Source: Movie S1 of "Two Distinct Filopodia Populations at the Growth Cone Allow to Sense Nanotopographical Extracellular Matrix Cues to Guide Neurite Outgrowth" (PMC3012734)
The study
The authors ask how the nanoscale shape of a laminin-coated surface affects the outgrowth of neurites (the processes that become axons and dendrites). They compare flat laminin-coated coverslips ("plain") with laminin-coated arrays of parallel polymer ridges ("line"). Ridges are 350 nm wide and 350 nm high; the paper says its detailed work used the 1:5 pattern, with grooves five times the ridge width.

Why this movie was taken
It is part of the description of neurite dynamics on the two substrates. The cells are N1E-115 mouse neuroblastoma cells, differentiated by serum starvation and then replated. Phase contrast, no fluorescent marker and no drug. Left panel: plain substrate; right panel: line substrate, with the line pattern running vertically. Filming began 2 hours after plating. The printed clock is in hours:minutes and runs from 00:00 to 02:34 over 30 frames, about 5 min apart. Scale bar 50 µm. The caption cites Fig. 4, but the phase contrast series is in Fig. 3.

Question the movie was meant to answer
How do the neurites of these cells behave over time on each substrate, and does their behaviour differ between the two?

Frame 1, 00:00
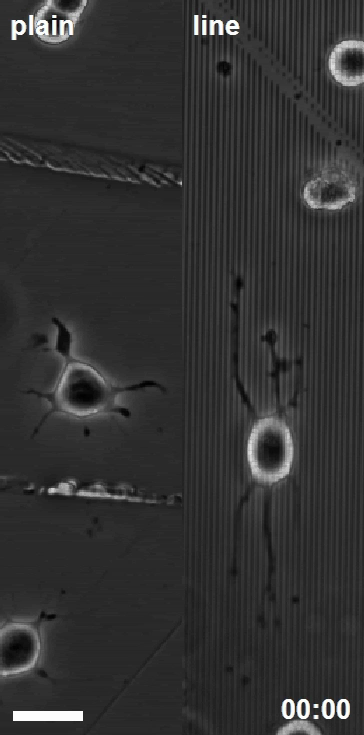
Each N1E-115 cell is rebuilding its neurites 2 hours after replating, and the two surfaces have already given it different shapes. A neurite is a microtubule-filled shaft tipped by a growth cone, whose actin-rich filopodia and lamellipodia probe the surface. Integrins bind laminin and couple to actin, so adhesion resists contraction and microtubules can advance behind the tip. Serum starvation favours this state, since serum lipids drive RhoA-dependent contraction and neurite collapse. Laminin coats both surfaces, so the comparison tests what ridge shape adds: whether it changes the direction, extension and retraction of neurites.

On the plain surface, the central cell has several short processes pointing in different directions. The longest reaches about 40 µm and curves near its end. A broad swelling on another is dark with a bright halo, so it is thick rather than spread thin; it is probably a poorly spread growth cone. On the ridges, the cell's soma is elongated along the pattern (about 1.5 times longer than wide) and its neurites leave from both ends, the longest reaching roughly 100 µm. One leaves the soma obliquely, then turns parallel to the ridges, which suggests that the topography steers it. Nearby cells on the ridges remain round without clear neurites, so not every cell has responded. One frame cannot show whether the longer neurites grew faster or retracted less.

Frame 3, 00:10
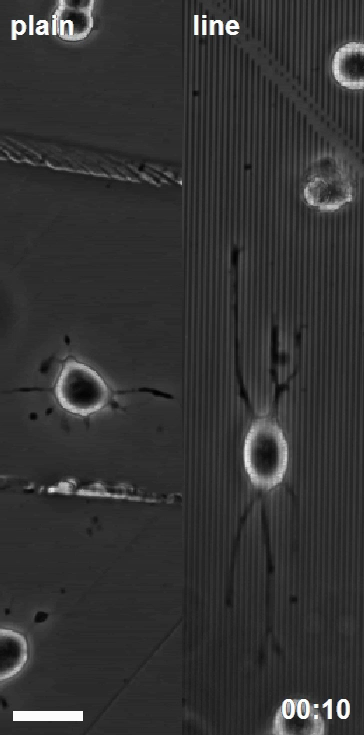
On the ridges, the cell is lengthening neurites from both ends at once, while the cell on plain laminin extends some and withdraws others. The longest upper neurite on the ridges and the two main lower ones each gain roughly 20-25 µm, about 2 µm/min. Because they advance in opposite directions, this is growth rather than drift of the cell. Their paths stay close to the ridge axis, probably because adhesion and actin-driven protrusion are favoured along it, letting microtubules follow. The middle upper process shortens, then re-extends, and now shares a forked base with its neighbour, so growth here is not uniformly stable.

On plain laminin, the broad upper growth cone collapses toward the soma within minutes and some lower processes shrink, while the left neurite gains at least 15 µm and the right one only a few. Local actomyosin contraction probably overcomes weak adhesion in the losing processes. This cell can therefore grow neurites quickly; early evidence points to poorer retention, though only one cell per surface is followed closely.

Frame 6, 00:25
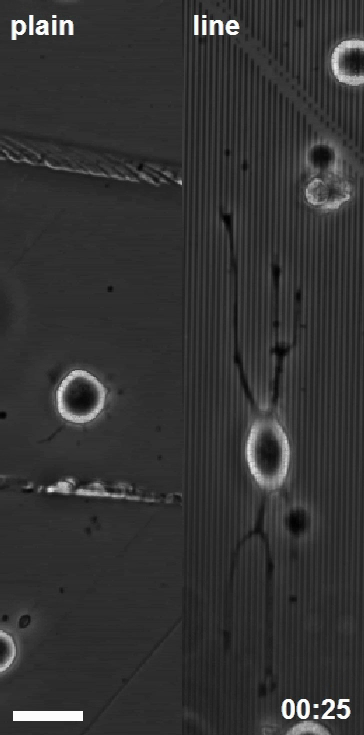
On plain laminin, the cell withdraws both of its long neurites. The right one shortens from about 45 µm to a faint stub within 15 min, fastest in the first 5 min (about 4 µm/min), and the left one is lost over the same period. Both tips condense into dark bulbs as they recede, as in retraction bulbs, and the soma rounds up. This suggests that adhesion released and actomyosin contraction pulled membrane and cytoplasm back while microtubules shortened or were reeled in. New growth hasn't stopped: a branched lower process appears briefly, and a thin one remains.

On the ridges, all five main neurites gain about 20-45 µm, the middle upper one most; the longest upper neurite nearly stalls in the last 5 min. The two main lower neurites now share a trunk, their fork moving away from a nearly stationary soma. Adhesion between the two shafts probably zips their bases together while their distal parts stay aligned with the ridges. In cultured olfactory axons, shaft adhesion drives such zippering and tension along the axons opposes it (PMC5478281). The difference in retention strengthens the case for poorer holding on plain laminin, in this pair of cells.

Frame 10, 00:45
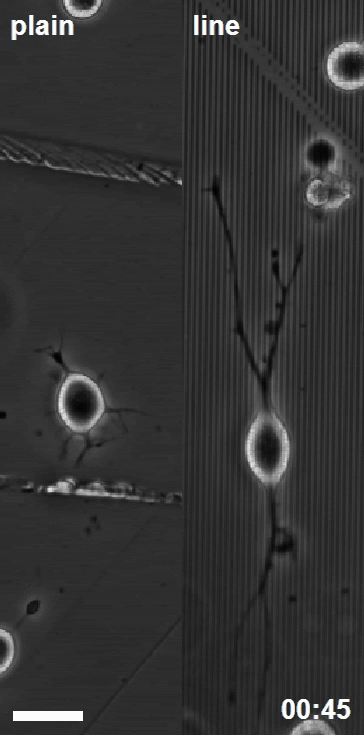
On plain laminin, the cell finishes one retraction cycle and starts another round of outgrowth. Its last thin lower process condenses to a short bulb by 00:35 and is essentially gone at 00:40, when new processes begin to sprout at several sites around the soma. By 00:45 they are branched and up to about 30 µm long, pointing in different directions. Such a quick switch suggests that the protrusive machinery stayed intact and contraction eased, perhaps as RhoA activity fell, although signalling isn't visible. The deficit looks more like poor retention than failed initiation.

On the ridges, the cell keeps all five neurites and lengthens most of them: the left lower one gains about 45 µm and the right upper one about 25 µm, while the right lower one reaches the edge of the field and the middle upper one adds little. Upper bases now merge into a short trunk, and the other forks move outward by about 40 µm, so zippering is under way at both ends of the cell. The longest neurite straightens, a sign that it is under tension, and its tip drifts obliquely across several ridges, so topography biases its direction without confining it.

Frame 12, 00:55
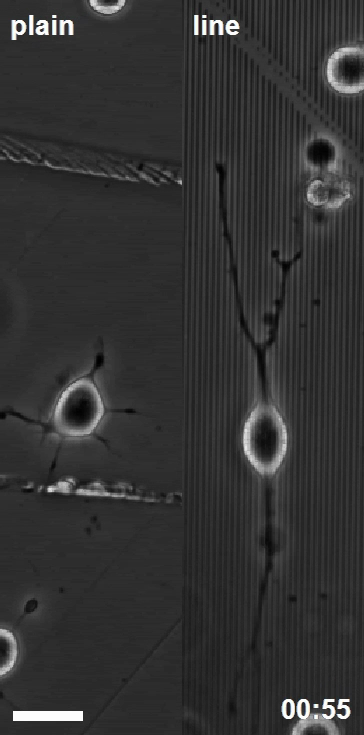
The plain-surface cell turns over its neurites within minutes. By 00:50 it has lost its branched upper process, reduced its branched lower process to a dark stub and pruned the right neurite to one shaft, while a lower left sprout has grown to nearly 30 µm. In the next 5 min it extends a left process at least 30 µm long, at least 6 µm/min, from a site where a broad, flat protrusion had appeared, probably a lamellipodium consolidated by entering microtubules. Outgrowth on plain laminin can thus be very fast. Several processes now draw the soma into corners, suggesting they are attached and under tension, though still without a common direction.

On the ridges, the cell mostly rearranges existing neurites. The upper trunk's fork moves outward by about 25 µm and the lower one by about 40 µm, while most visible tips advance much less, so this is mainly zippering. The longest neurite gains little beyond the soma's upward shift and swings closer to the ridge axis. The right upper neurite is the exception: its faint growth cone advances about 20 µm along the ridges, toward a neighbouring clump of debris. The middle upper neurite's bulb stays in place while the fork moves up to meet it, so this branch is shortened by zippering more than by withdrawal of its tip. The right lower tip has left the field.

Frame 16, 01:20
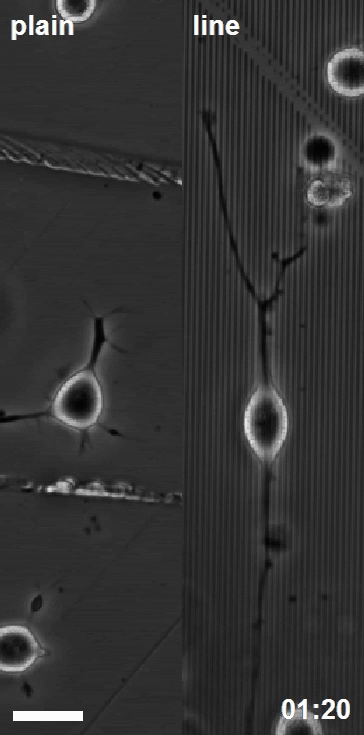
The plain-surface cell begins to keep some neurites while still discarding others. Its upper stub rebuilds into a thick shaft about 35 µm long, tipped and flanked by fine filopodia-like branches. The left neurite first draws back into several short branches by 01:00, then consolidates into one thick shaft that leaves the field by 01:10. Microtubules have probably entered and stabilised these two shafts. The right neurite condenses to a bulb and is gone by 01:05. The lower right one grows to about 40 µm by 01:10, then collapses to a bulb trailing a thin thread within 10 min. Poor retention therefore applies to individual neurites, not equally to all.

On the ridges, the longest neurite resumes growth, advancing about 2 µm/min in the last 10 min and still crossing ridges slightly. The upper fork moves outward about 30 µm, mostly in those same 10 min: more zippering. The right neurite now bends sharply beside the clump of debris, and the bend stays put, probably held by adhesion to a ridge, while a faint thread runs on along the ridges to a tip that can't be followed there. The soma shifts about 12 µm upward, suggesting that tension favours the upper neurites. The lower neurites straighten into one visible path that leaves the field, so their length can't be judged.

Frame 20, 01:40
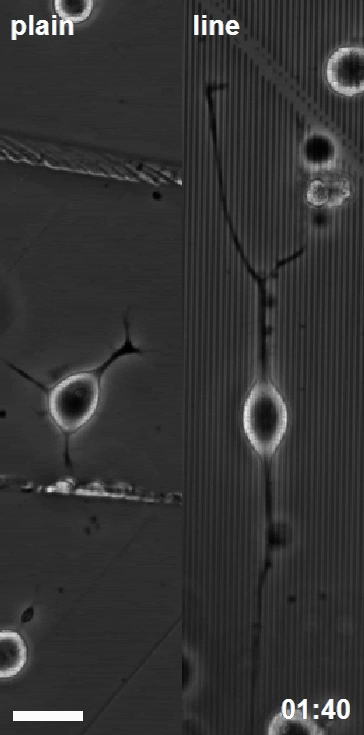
The plain-surface cell remodels both neurites it had seemed to keep, so my suggestion that microtubules had stabilised those shafts now looks wrong. The upper shaft collapses to a bulb near the soma by 01:30, but its side process survives. A neurite nearly 30 µm long regrows in that direction by 01:40, ending in a triangular growth cone with filopodia, so a surviving adhesion probably redirected outgrowth. The old left neurite, still at least 28 µm long at 01:30, is gone 5 min later, a loss of over 5 µm/min, while a neighbouring sprout lengthens to about 35 µm. Of several lower sprouts, one persists and thickens. Growth and loss therefore run side by side, still without a common axis.

On the ridges, the longest neurite advances about 20 µm by 01:30, its end aligning better with the ridges, then stalls. Its tip bends first to one side and then branches to the other, suggesting a growth cone still exploring across the ridges while the shaft holds. The upper fork moves outward about 16 µm while the bend in the right neurite stays put, continuing the zippering. The middle upper neurite, shortened to a bulb beside the right one, is no longer distinct by 01:35. It was absorbed or withdrawn, so the ridge cell also loses a separate branch.

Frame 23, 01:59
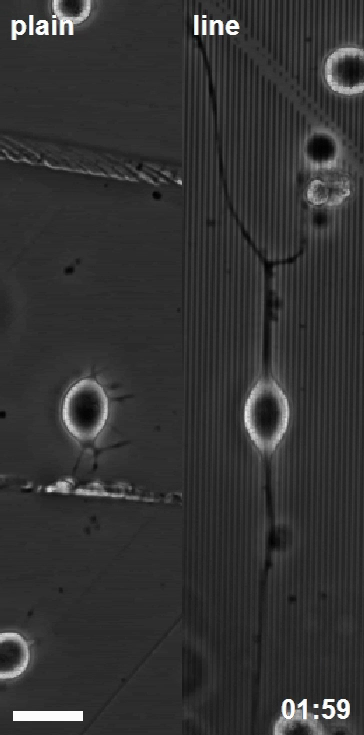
The plain-surface cell goes through another near-complete cycle of loss and replacement. The left neurite, about 35 µm long, is all but gone by 01:45, at least 6 µm/min, similar to the old left neurite's loss and faster than the retractions in the first half hour. Such speed suggests sudden detachment and recoil under tension more than gradual disassembly. The upper growth cone keeps its filopodia until 01:45, then collapses to a bulb near the soma by 01:50. Meanwhile thin sprouts emerge on the bare right flank and lower pole. The soma shifts about 11 µm, to the right and away from the lost upper neurite, probably as attachments change. A neighbouring plain-surface cell also withdraws a bulb-tipped process by 01:50. That cell had carried one within about 30 µm of its soma since early in the movie, so a bulb doesn't always mean immediate loss.

On the ridges, the longest neurite drops its side branch by 01:45 and advances at least 35 µm, beyond the visible field; its stall was a pause. The upper fork moves outward about 12 µm with the soma nearly still, so zippering continues.

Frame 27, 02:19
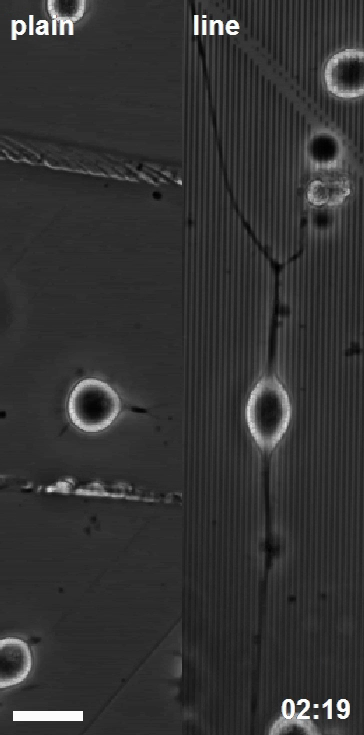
The plain-surface cell again replaces one neurite with another. From 02:04 one of the sprouts on its right flank, about 28 µm long, outlasts the others and holds its length. From 02:09 a dark thickening forms on the shaft and sits farther from the soma, with only a thin thread beyond it. This could be cytoplasm moving outward or a distal part collapsing back, and length alone can't decide. The branched lower process stays until 02:14, then is gone 5 min later, at least 4 µm/min. The soma drifts about 6 µm right before that loss, toward the growing process. Once the lower process goes, it rounds up and moves about 3 µm away from that side, as if an anchor had let go. The neighbouring cell's remaining thread also shortens to near its soma.

On the ridges, the main neurites persist, but the upper fork stops moving outward. After 02:04 it slides about 9 µm sideways toward the right branch, which straightens and shortens while the soma stays put. Over the same time a dark bulb on that neurite's far segment moves about 10 µm back toward the bend. The right neurite is therefore probably starting to contract and pulling the fork, so zippering has paused at a new force balance.

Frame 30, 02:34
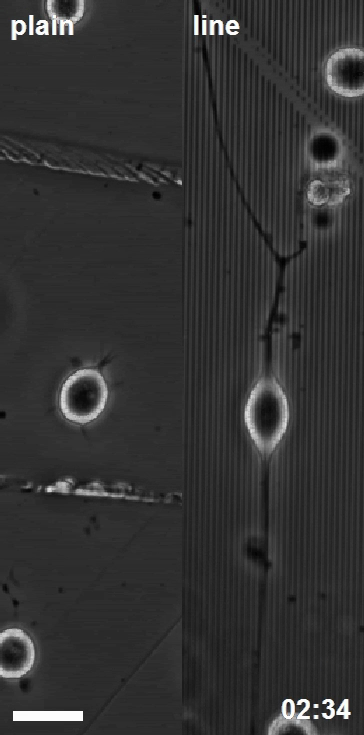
The plain-surface cell ends the movie as it began, replacing neurites without keeping them. By 02:24 its right process has collapsed, leaving only a faint thread. This makes collapse the likelier reading of the dark thickening I couldn't interpret, though it had moved outward first. The soma shifts about 10 µm away from the lost attachment by 02:34, while a new upper-right process branches and a thin lower one appears, both only 10-15 µm long. The neighbour loses its last stub by 02:29 and starts another process, so it turns over neurites too.

On the ridges, the longest upper and the lower neurites persist, but the right upper neurite keeps withdrawing: its dark bulb moves a further 17 µm or so back, to the bend, at about 1 µm/min. Faint beads stay behind along the ridges, perhaps remnants still attached there. The fork moves about 6 µm outward and toward that branch, bending the trunk, so the branch is probably still anchored at the bend and contracting. Ridges therefore don't abolish retraction; in this cell they accompany better retention and aligned growth. With one main cell per surface, the movie illustrates this difference but can't establish its frequency or molecular cause.

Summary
N1E-115 cells extend neurites by coupling actin-driven growth cones to laminin, probably through integrins, while microtubules fill the shaft behind. A neurite persists when adhesion and microtubules withstand contraction. On plain laminin, the main cell could start neurites but not hold them. It had several at 00:00, nearly none at 00:25, branched sprouts by 00:45 and a filopodia-bearing upper shaft plus a left neurite at 01:20. Those and their replacements were lost by 01:59, and only short processes remained at 02:34. Losses ran at about 4-7 µm/min, often ending in dark bulbs, as expected if adhesions released and contraction pulled the shaft back.

On the ridges, the main cell grew neurites from both ends. Its longest went from about 100 µm at 00:00 to beyond the field by 01:59, at least 250 µm from the soma. Neighbouring shafts merged into trunks as their forks moved outward, and the middle upper neurite was no longer separate by 01:35. Retraction still occurred, most clearly in the right upper neurite after 02:04.

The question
Behaviour differs between the two main cells. The plain-surface neurites point in many directions and repeatedly extend and collapse (00:00, 00:25, 01:20, 01:59, 02:34). The ridge cell's neurites follow the pattern approximately, grow with pauses and mostly persist, as the same frames show. Outgrowth on plain laminin isn't slower: the ridge neurites advance at about 2 µm/min, while the plain cell once extends a process at 6 µm/min or more (00:50-00:55). Retention and direction therefore seem to differ more than the ability to initiate or extend.

The movie answers partly. It shows the contrast clearly, but in one main cell per surface; a plain-surface neighbour also lost processes, and nearby ridge cells stayed round. The study's second recording agrees: a plain-surface cell collapses its neurites and wanders, while a ridge cell that starts round grows two opposed neurites and keeps them. Two pairs can't give frequencies or identify adhesion, RhoA signalling or microtubules as the cause.

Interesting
1. Neurites on the ridges zipper together. The upper fork travels from near the soma at 00:25 to about 80 µm away by 01:59, and several neurites become one trunk. In olfactory axons, shaft adhesion drives zippering and tension opposes it (PMC5478281), so adhesion could simplify this cell toward a bipolar form, with tension setting where the fork rests. I'm confident of the merging, less of the cause. Cutting one branch by laser should make the fork recoil, and blocking cell-cell adhesion should slow merging.

2. The longest ridge neurite runs straight but obliquely across ridges (01:20, 02:34). Its shaft may be held mainly at tip and fork, with only the growth cone strongly guided. The right upper neurite instead keeps a sharp bend in one place from about 00:55 on, as if pinned there. I'm moderately sure. Labelled paxillin, or shaft severing, would show where each is anchored.

3. The plain-surface cell loses most neurites close together, around 00:25 and 01:50, then sprouts again; the plain-surface cell in the second recording also loses both neurites together and rounds up. Cell-wide contractile episodes could explain this, but coincidence could too, so my confidence is low. A RhoA biosensor, with and without ROCK inhibition, would test it across many cells.

